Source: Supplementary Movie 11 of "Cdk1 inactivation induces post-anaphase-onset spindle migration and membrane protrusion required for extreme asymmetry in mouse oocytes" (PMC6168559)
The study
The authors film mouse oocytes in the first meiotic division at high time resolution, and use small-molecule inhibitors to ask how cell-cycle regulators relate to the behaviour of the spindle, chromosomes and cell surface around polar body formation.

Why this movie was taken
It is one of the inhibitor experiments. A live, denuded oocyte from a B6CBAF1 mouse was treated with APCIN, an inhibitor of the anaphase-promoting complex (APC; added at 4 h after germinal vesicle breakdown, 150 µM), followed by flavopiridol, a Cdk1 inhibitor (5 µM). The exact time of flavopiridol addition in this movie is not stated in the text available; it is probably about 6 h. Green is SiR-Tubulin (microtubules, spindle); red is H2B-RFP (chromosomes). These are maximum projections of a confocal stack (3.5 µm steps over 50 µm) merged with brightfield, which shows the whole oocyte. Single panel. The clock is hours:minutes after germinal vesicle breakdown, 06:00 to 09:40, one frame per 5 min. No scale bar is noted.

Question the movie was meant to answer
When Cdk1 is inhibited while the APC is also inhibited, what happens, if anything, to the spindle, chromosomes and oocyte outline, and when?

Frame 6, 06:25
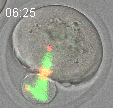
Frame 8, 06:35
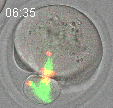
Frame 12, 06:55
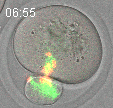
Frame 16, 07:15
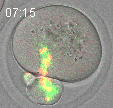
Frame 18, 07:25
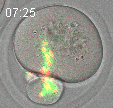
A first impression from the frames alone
The leading chromosome reverses direction in step with loss and regrowth of the inner half-spindle. From about 06:25 the deep spot retreats toward the neck with the shrinking tubulin cone. It pauses around 06:40-06:50, when tubulin is shortest. It then moves inward again to about 07:30, ending deeper than where it began its retreat. A small tubulin-poor gap lies between the spot and the cone at 06:25-06:40. The notes describe the phases separately, but the shared turning point suggests one switch governing both microtubule length and chromosome position. The turn coincides with the first chromatin entering the inner half-spindle (06:50), so chromatin-driven assembly is a candidate trigger. A partial rise in kinase activity or fading of the drug effect is another.

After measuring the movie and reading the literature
Retained spindle half shrinks, then regrows with chromosomes
In one mouse egg treated with two cell-cycle inhibitors, the spindle half left inside the egg shrank toward the bud with a stray chromosome at its tip and then regrew as other chromosomes moved in; the stray chromosome probably only returned to about its starting depth, while a second chromosome overtook it and went deeper.

This is one oocyte, and neither kinase activity nor depth can be read from its movie. When Cdk1 is inhibited with the APC already blocked, the spindle slides into a protrusion and unsegregated chromosomes lodge in the furrow. One chromosome sits at the inner pole. The first reader saw it retreat with the shrinking inner half-spindle and then advance, and proposed a single switch for microtubule length and chromosome position.

The reversal is real. The isolated spot moves 9 px toward the neck between 06:25 and 06:45, then turns. Oocyte-side tubulin falls by a third to a minimum at 06:40 and more than doubles by 07:30. Spot and tubulin amount both break at frame 9.2; drift is about 1 px.

Two parts need correction. Roughly 40-50% of the retreat is shared with the whole chromatin mass, and polar-body tubulin rises meanwhile, so spindle migration contributes. And the spot probably does not end deeper: a second chromosome joins it at 07:05 and leads from 07:20. Keeping identities is cheaper at 6 of 6 later steps, though the first step is ambiguous for the original.

Other movies weaken both proposed causes. In Movie 20 (flavopiridol alone) a polar chromosome rides the retreating tip, then the tubulin edge reverses by 2-6 px, depending on threshold, while the leading chromatin continues outward. The two can separate, though this may be splaying rather than growth. Chromatin entry gave no sustained regrowth in 2 of 2 movies measured: with MG132 tubulin only fell, and with flavopiridol at 4 h there was a small transient bump. In the main movie entry is seen at or just after the turn, so a contribution is not excluded.

The best account is sequential: migration and tapering, then gathering of the retained chromosomes into a rebuilding spindle, which by 09:20-09:40 is a separate elongated structure with condensed chromosomes. Returning M-phase conditions would permit this, but that is inferred. Stable cyclin B is not enough, because Supplementary Fig. 6 shows MG132 preserves it equally and the MG132 oocyte does not regrow within its shorter, dimmer record.

Fig. 2g jumps from 06:45 to 08:35, across the reversal, and the paper reports only migration, protrusion and entrapment here. It describes collapse into an interphase-like state under flavopiridol, and PMC4418673 found decondensed nuclei at the same dose. Spindle rebuilding after meiosis I is normal biology, so this is an unreported instance of a known kind. A decisive test would image several APCIN+flavopiridol oocytes in 3D with a Cdk1 sensor, adding fresh drug at 06:40.

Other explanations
Chromatin-triggered assembly as sufficient trigger (about 12%). For: influx at f11 is close to the turn; Movie 10 has a small tubulin bump (7.3k to 9.5k, f11-f14) as chromatin enters (1.0k to 8.5k). Against: that bump falls to about 3k, and in Movie 12 inner chromatin rises from 1.2k to 9.9k while tubulin falls from 12.2k to 7.6k. Sustained regrowth with entry: 0 of 2. Other drugs, so a contribution with APCIN is untested.

One kinase switch for length and position (about 15%). For: coincident breaks at frame 9.2. Against: Movie 20 separation, small and in another treatment; probable identity swap removes the overshoot. Partial recovery of kinase activity as a permissive background is part of the best explanation. Against that too: Supplementary Fig. 6 shows MG132 and APCIN stabilise cyclin B1 alike, yet the MG132 oocyte does not regrow by 07:45. Cyclin B stability alone therefore does not explain regrowth; Movie 12 is short and dim.

Tilt in depth (about 10%). For: maximum projection. Against: tubulin amount as well as length changes, and the rise lasts over an hour.

Drift, splicing, bleaching (under 3%): about 1 px drift, no repeated frames, signal rises.

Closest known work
Nearest: PMC6168559 (source, opened). Same oocyte; reports migration and entrapment here and collapse with flavopiridol elsewhere. Left as new: the reversal and rebuilding after 06:40 in this one oocyte.
PMC4418673 (opened): normal MI-to-MII reassembly of a bipolar spindle; 5 µM flavopiridol from 9 h gives decondensed chromatin in a nucleus, a diffuse microtubule network and a persistent central spindle after 20 h. Differs: no APC inhibitor, fixed endpoint, opposite outcome.
PMC3969274 (opened, passages): nondegradable cyclin B with Cdk1-resistant separase reverts the system to a prometaphase-like state. Same theme of reversible exit; no half-spindle dynamics.
PMC8629431 (opened, passages): oocytes with catalytically inactive separase extrude a polar body with bivalents unresolved. No Cdk1 inhibitor or regrowth record in the passages read.
PMC2664963 (opened, passages): DNA beads make spindles and move poleward in mouse eggs; meiosis II.
PMC3179692 (abstract only): chromosomes induce spindle formation in mouse eggs.

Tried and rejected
Treating the deepest red spot as one object to f19: rejected by two-spot fits and assignment costs.
Brightness as an identity marker: weak, saturation.
Ordering the turns by break fits: intervals overlap; chromatin fit uninformative.
Lowest tip threshold: caught cytoplasmic background.
Movie 9 as control: normal anaphase.
Reading Movie 20's edge reversal as regrowth: not claimed, since it is threshold-dependent and total tubulin is flat.
Literature: no report of spindle regrowth under a Cdk1 inhibitor with APC or proteasome block in oocytes in nine title/abstract searches of open papers.

